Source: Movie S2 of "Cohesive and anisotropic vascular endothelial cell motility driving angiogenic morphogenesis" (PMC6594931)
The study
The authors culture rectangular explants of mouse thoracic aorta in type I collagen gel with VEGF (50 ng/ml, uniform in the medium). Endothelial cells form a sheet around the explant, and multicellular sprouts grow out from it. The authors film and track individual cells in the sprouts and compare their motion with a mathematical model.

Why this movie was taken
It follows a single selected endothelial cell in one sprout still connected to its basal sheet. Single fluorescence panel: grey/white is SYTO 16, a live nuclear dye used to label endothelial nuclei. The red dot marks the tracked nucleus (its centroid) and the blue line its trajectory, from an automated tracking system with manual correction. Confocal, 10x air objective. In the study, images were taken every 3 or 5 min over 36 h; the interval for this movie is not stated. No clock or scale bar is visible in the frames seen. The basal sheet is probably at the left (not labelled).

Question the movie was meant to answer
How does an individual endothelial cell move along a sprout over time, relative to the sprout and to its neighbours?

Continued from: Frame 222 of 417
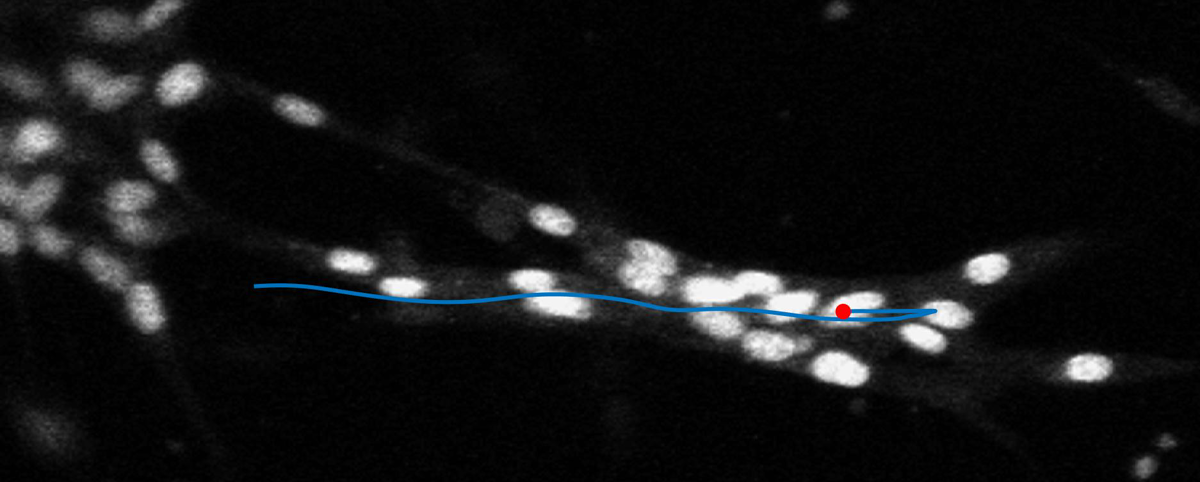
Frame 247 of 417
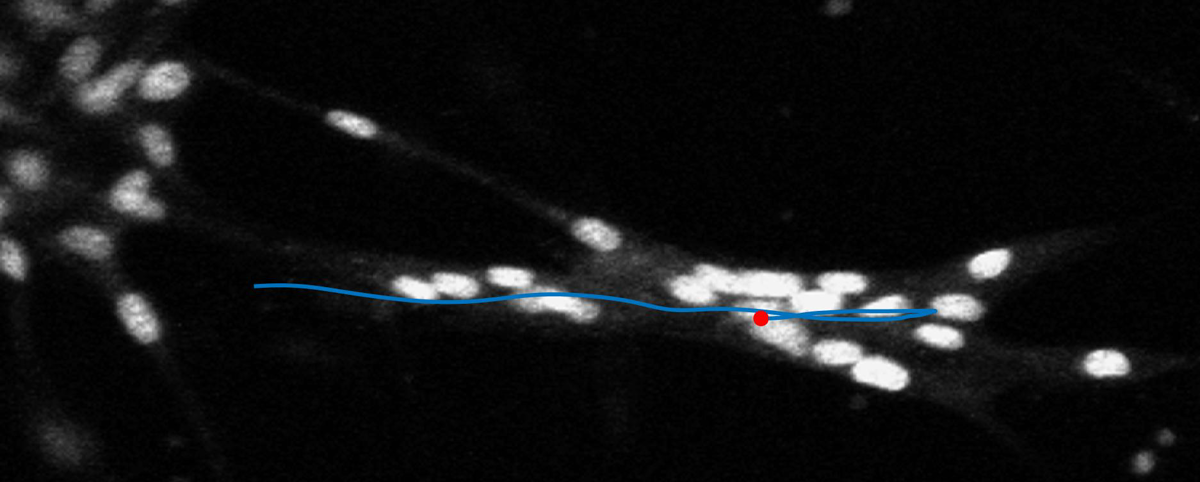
The tracked endothelial cell is now retreating faster, late in the interval at least as fast as its long-run outward pace, so it is probably migrating actively toward the sheet. Its nucleus clears the upper file, then threads between the upper and lower files and slides over a lower nucleus. About five cells pass it outward. One of them, the second sprout's former leader, moves at similar speed along the upper edge. Motile cells thus share the cord with opposite polarity, which a common traction or recoil cannot explain. The retreat now spans about three nuclear lengths, making nuclear sliding in an anchored cell less likely, though not excluded.

The main leader's own drift back has stopped and the side-branch leader advances slowly, so followers compact behind the fork. The second sprout's paired nuclei merge into the upper file, and its next follower reaches the confluence, showing that cells cross from one cord into the other. Near the main base, one cell catches another; overlap hides whether they swap places. No sheet nucleus enters, so the supply gap widens.

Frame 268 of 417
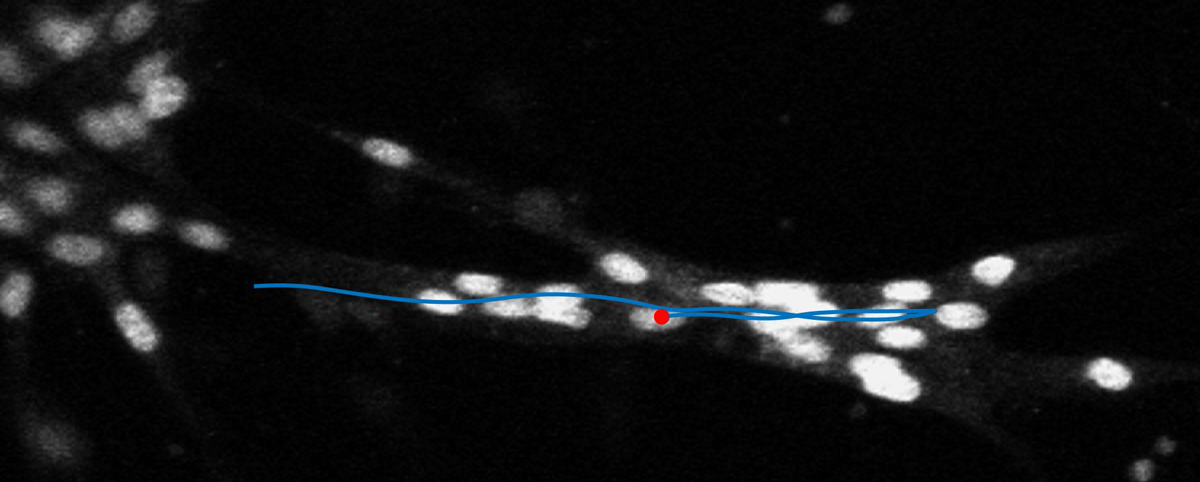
The tracked endothelial cell has left the lead group altogether, migrating back toward the sheet into the nucleus-poor stretch before the trailing cluster. It starts faster than its average outward pace, then eases to about that pace. The retreat now covers more than five nuclear lengths, so nuclear sliding within an anchored cell looks still less likely.

Reversal occurs elsewhere too: at the fork, one lower nucleus moves steadily back as the second sprout's former leader advances past it along the upper edge. Both branch leaders barely move, so this mixing adds little length. In the trailing cluster, one nucleus probably slips forward past an upper neighbour that drifts back, although overlap obscures identities.

The supply gap begins to close as two overlapped sheet nuclei separate, probably by sliding, and one enters the main base with another behind. The second sprout's next cell passes into the confluence, while a dim, probably out-of-focus nucleus drifts back beside that sprout, so traffic at the junction may run both ways.

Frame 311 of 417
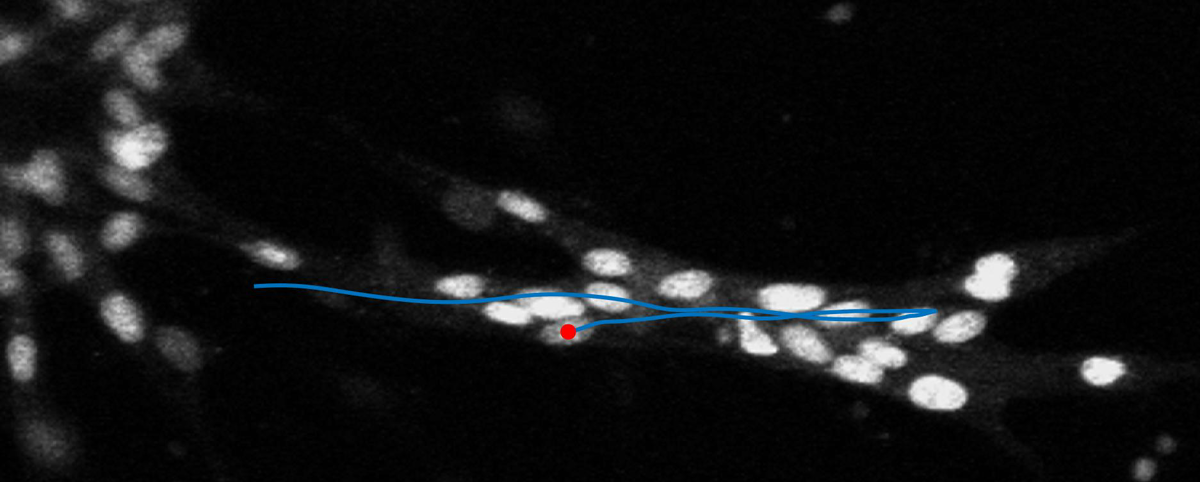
The tracked endothelial cell keeps retreating, slower at a little over half its average outward pace, and settles along the lower edge of the trailing cluster. Its retreat now spans seven or eight nuclear lengths, so whole-cell migration is much likelier than nuclear sliding. A cell leaving that cluster passes it going outward, then stalls, while the rearmost nucleus slips beneath an upper neighbour drifting back: followers exchange rank too.

The main leader and side-branch leader are stalled, yet the second sprout's former leader reaches the main leader along the upper edge and overlaps it, having crossed into and run the length of the other cord. In the lower front, a pair separates as one cell advances and its partner falls back towards a nucleus slipping out of the middle cluster; these had overlapped, so sliding is likelier than division. Another nucleus emerges from that cluster moving back, compact and then hooked, perhaps squeezed between neighbours or condensing.

In the second sprout, one nucleus accelerates towards the confluence while the dim nucleus retreats past it, strengthening the case for two-way traffic. One cell creeps into the main base, but the next does not follow, so recruitment remains weak.

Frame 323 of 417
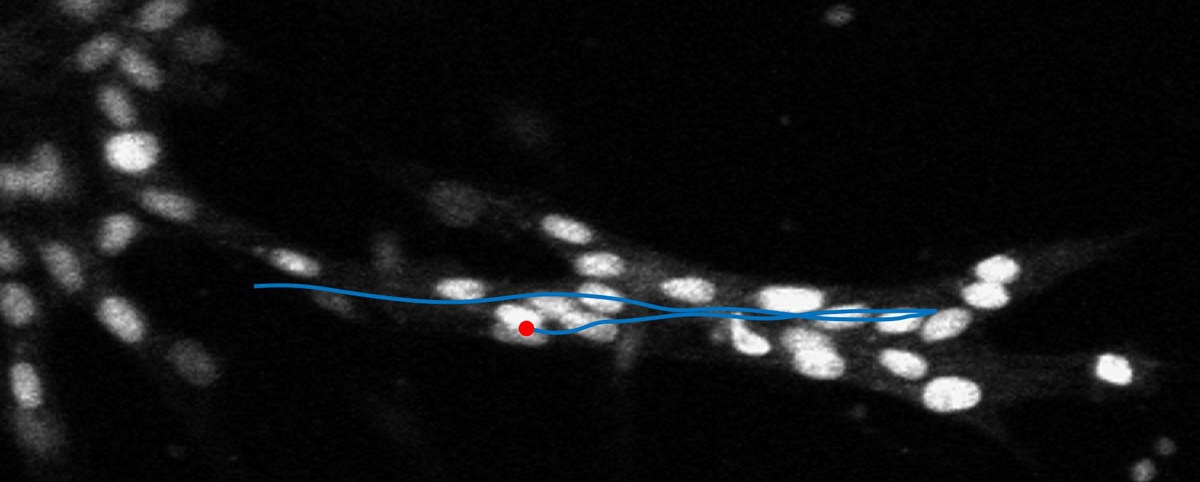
The tracked endothelial cell is picking up speed again as it migrates toward the sheet, back to about its long-run outward pace. Its nucleus slides steadily beneath the trailing cluster, largely overlapping a cell there that creeps outward, while another nucleus emerges on the outward side. The dense cluster therefore does not block it.

At the front, an outward-moving cell in the lower file keeps advancing as its former partner retreats until it overlaps a near-stationary neighbour, again favouring independent polarity. The main leader and the follower that reached it separate side by side without gaining length. The side-branch leader drifts back, then jumps outward by about half a nuclear length as its nucleus becomes smaller and brighter; release of a held nucleus, early mitosis or condensation before death is possible, but none is shown.

A dim streak crosses the sprout's edge below the trailing cluster; a body out of focus in the gel is as likely as a protrusion. In the second sprout, a follower quickly closes on its slow neighbour as the dim nucleus retreats. Recruitment revives: a sheet nucleus now follows the first cell into the main base.

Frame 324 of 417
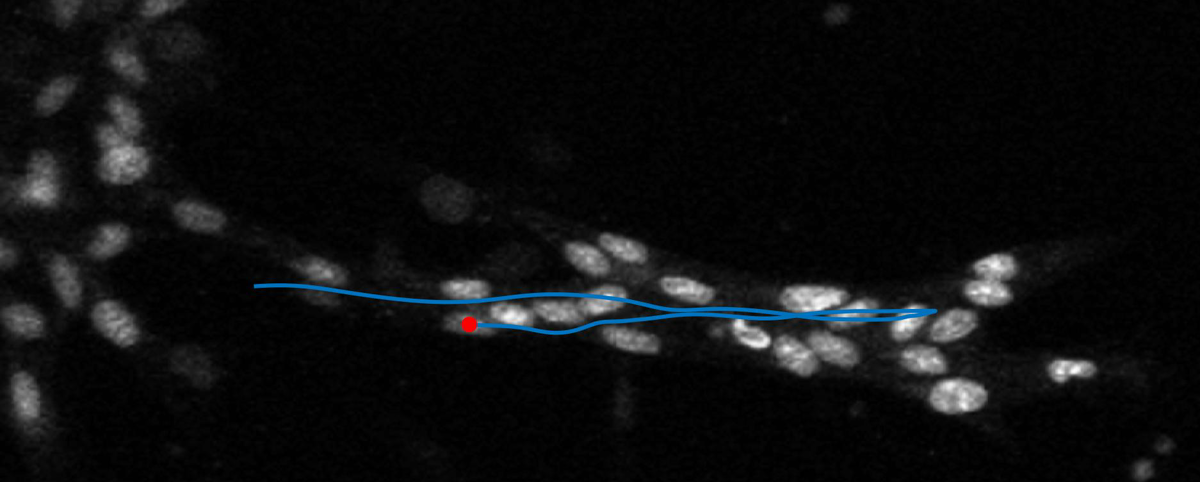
The tracked endothelial cell reaches the rear of the trailing cluster, still heading toward the sheet. Its nucleus shifts in one step by about fifteen frames' worth of its usual outward pace, and nuclei elsewhere jump too, so filming probably paused. These steps should not be read as acceleration, and dimmer nuclei with visible internal texture probably reflect a new imaging setting rather than chromatin change.

Motion across the gap is still not shared. One nucleus has moved outward along the lower edge of the trailing cluster, opposite to the tracked cell, and two cells at the main base have advanced, so recruitment continues. At the front, the main leader and its companion hardly move, while an overlapped lower pair now lies apart, probably by sliding.

The side-branch leader's nucleus has fallen back by about a nuclear length and looks thin, bright and two-lobed. Division, nuclear deformation and early cell death all remain possible. The compact nucleus under the middle cluster now shows a bright hooked rim, unlike the even texture of its neighbours, as a condensing or strongly squeezed nucleus might. In the second sprout, two nuclei now sit close together at the confluence, consistent with the follower catching its neighbour.

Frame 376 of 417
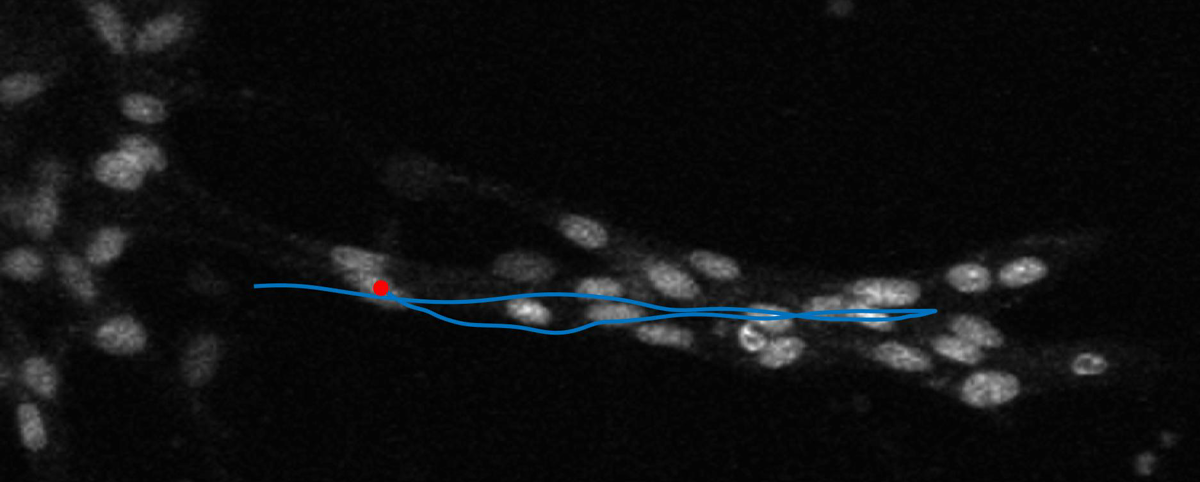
The tracked endothelial cell leaves the trailing cluster and re-enters the sprout base, meeting cells recruited from the sheet. Its nucleus slows to about a third of its average outward pace mid-interval, then speeds up again, ending overlapped with the slower recruit. A faster recruit closes on the same spot from the sheet side. Below them, a dim, out-of-focus nucleus falls back from the base towards the sheet, so the tracked cell is not the only one leaving. This head-on meeting, far from where the reversal began, fits whole-cell migration.

Opposite motion persists throughout. The two nuclei at the main tip slide apart, the lower, probably the second sprout's former leader, taking the lead as the other drifts back, so even tip position is exchangeable. Behind the fork, an upper-edge nucleus passes a retreating one; in the trailing cluster, an upper cell overtakes a nearly still neighbour. A second-sprout cell enters the main upper file, passing another before stalling.

The side-branch nucleus shrinks to a small ring without splitting, making division less likely than deformation or early death. The hooked nucleus in the lower file rounds into a small, bright ring and hardly moves, which also fits condensation.

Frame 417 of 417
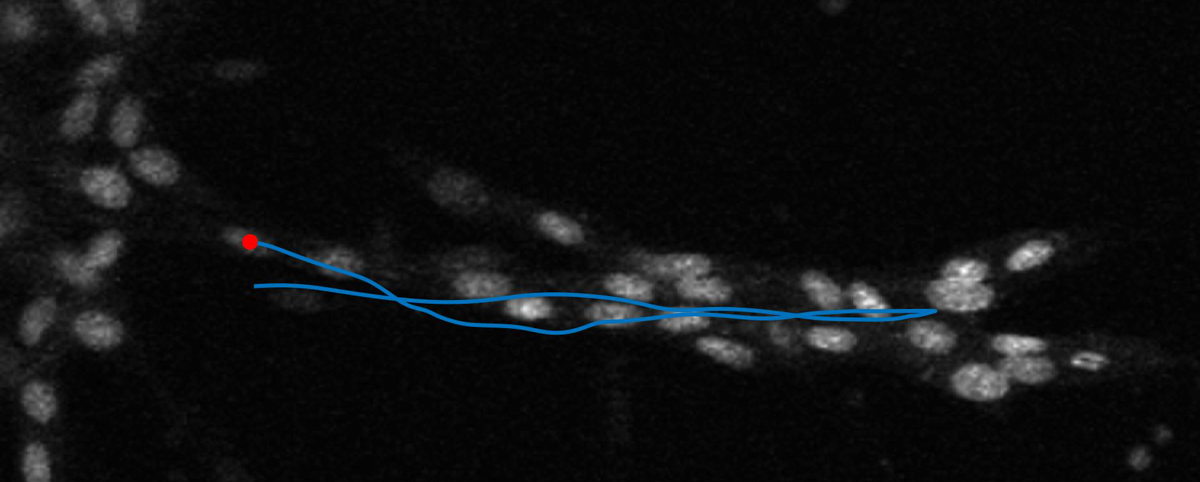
The tracked endothelial cell completes a round trip, ending level with its starting point but on a different path, just short of the basal sheet. Its nucleus accelerates past its long-run outward pace mid-interval, then slows. It passes both recruits: one advances towards the trailing cluster, while the other stalls and slips slightly back. A dim, out-of-focus nucleus also moves outward past it into the base. Retreat along the whole sprout makes whole-cell migration far likelier than nuclear sliding, probably through sustained repolarisation; its cause remains unseen.

The sprout persists while its members exchange places. A large follower draws level with the near-stationary second nucleus at the main tip, and a lower-branch follower overtakes two cells. In the second sprout, the dim nucleus turns outward as the cell ahead drifts back.

The bright, hooked nucleus in the lower file disappears. Just after a neighbour slides across it, it fades within two frames, around frame 389, and leaves no visible fragments. Collapse of a dying nucleus is a plausible cause, though expulsion from the focal plane is possible. The side-branch nucleus narrows without splitting or fragmenting, leaving its fate unresolved.

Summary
Endothelial cells build this sprout by moving individually within a shared, persisting cord, fed unevenly from the basal sheet. The interval is unstated, so times are frame numbers; filming probably paused between frames 323 and 324.

The tracked cell moved outward from near the base through the follower clusters, reaching second rank in the main branch by frame 110. The front forked by frame 122. The tracked cell slowed from about frame 136, reached its furthest point near frame 180 and reversed, and by frame 417 it was back level with its start, beside the sheet.

Other cells meanwhile advanced, stalled, retreated and overtook one another. Most lengthening came before the reversal; afterwards the main leader stalled, the side-branch leader went on until about frame 250, and followers compacted behind them. Cells from a second sprout entered the main cord from about frame 185, and recruitment became sparse. VEGF was uniform, so no imposed gradient explains these choices; changes in individual polarity, modulated by contacts and collagen, probably do.

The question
The movie answers this clearly for the tracked cell, and neighbours show it is not unique. The cell moved along the sprout axis in two long, persistent runs, outward (frames 1 to about 180) and back (to 417), with varying speed and one sustained reversal. It did not keep a fixed place: it overtook a neighbour by frame 110, was passed by that neighbour and others by about frame 222, and met oppositely moving cells at frames 247 and 376–417. A follower in the middle cluster also went out, turned near frame 50 and was back at the base by about frame 124; a second-sprout cell turned near frame 80 and returned by about frame 147. In other aortic-ring sprouts too, cells move forwards and backwards and change rank [PMC4654812]. The sprout did not retract with them, so motion was not simply carried by the cord. The return trip makes whole-cell migration far likelier than nuclear sliding. Nuclear dye shows neither polarity nor junctions, so the cause remains open.

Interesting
The tracked cell turned back beside the fork after closing on a stalled leader (frames 148–196). Contact-induced repolarisation is possible, but other cells turned far from the tip, so meeting a stalled leader is not required and spontaneous switching is as likely; confidence is low. Many tracked reversals, with membrane and Golgi labels and VE-cadherin perturbation, could separate these.

The second sprout merged with the main cord. Its leader overlapped a main-cord nucleus near frames 185–200, passed it, ran along the upper edge to reach the main leader by about frame 311, and probably led that tip by frame 376. A joining cord can therefore supply a new tip cell. The second sprout's stretch near the sheet became nucleus-poor, perhaps thinning after anastomosis. Shared cell traffic is convincing; lumens, junctions and thinning are not shown. Three-dimensional imaging of VE-cadherin, collagen IV and lumens would test them.

Two nuclei changed shape at the front. One in the lower file became compact and hooked (frames 290–324), then ring-like, and vanished around frame 389; the side-branch leader's became two-lobed, then small and ring-like, without splitting (frames 324–417). Cell death is plausible for the first and possible for the second, where squeezing could also explain the shape; image settings probably changed too. Caspase, histone and lamin reporters would distinguish death, division and deformation.

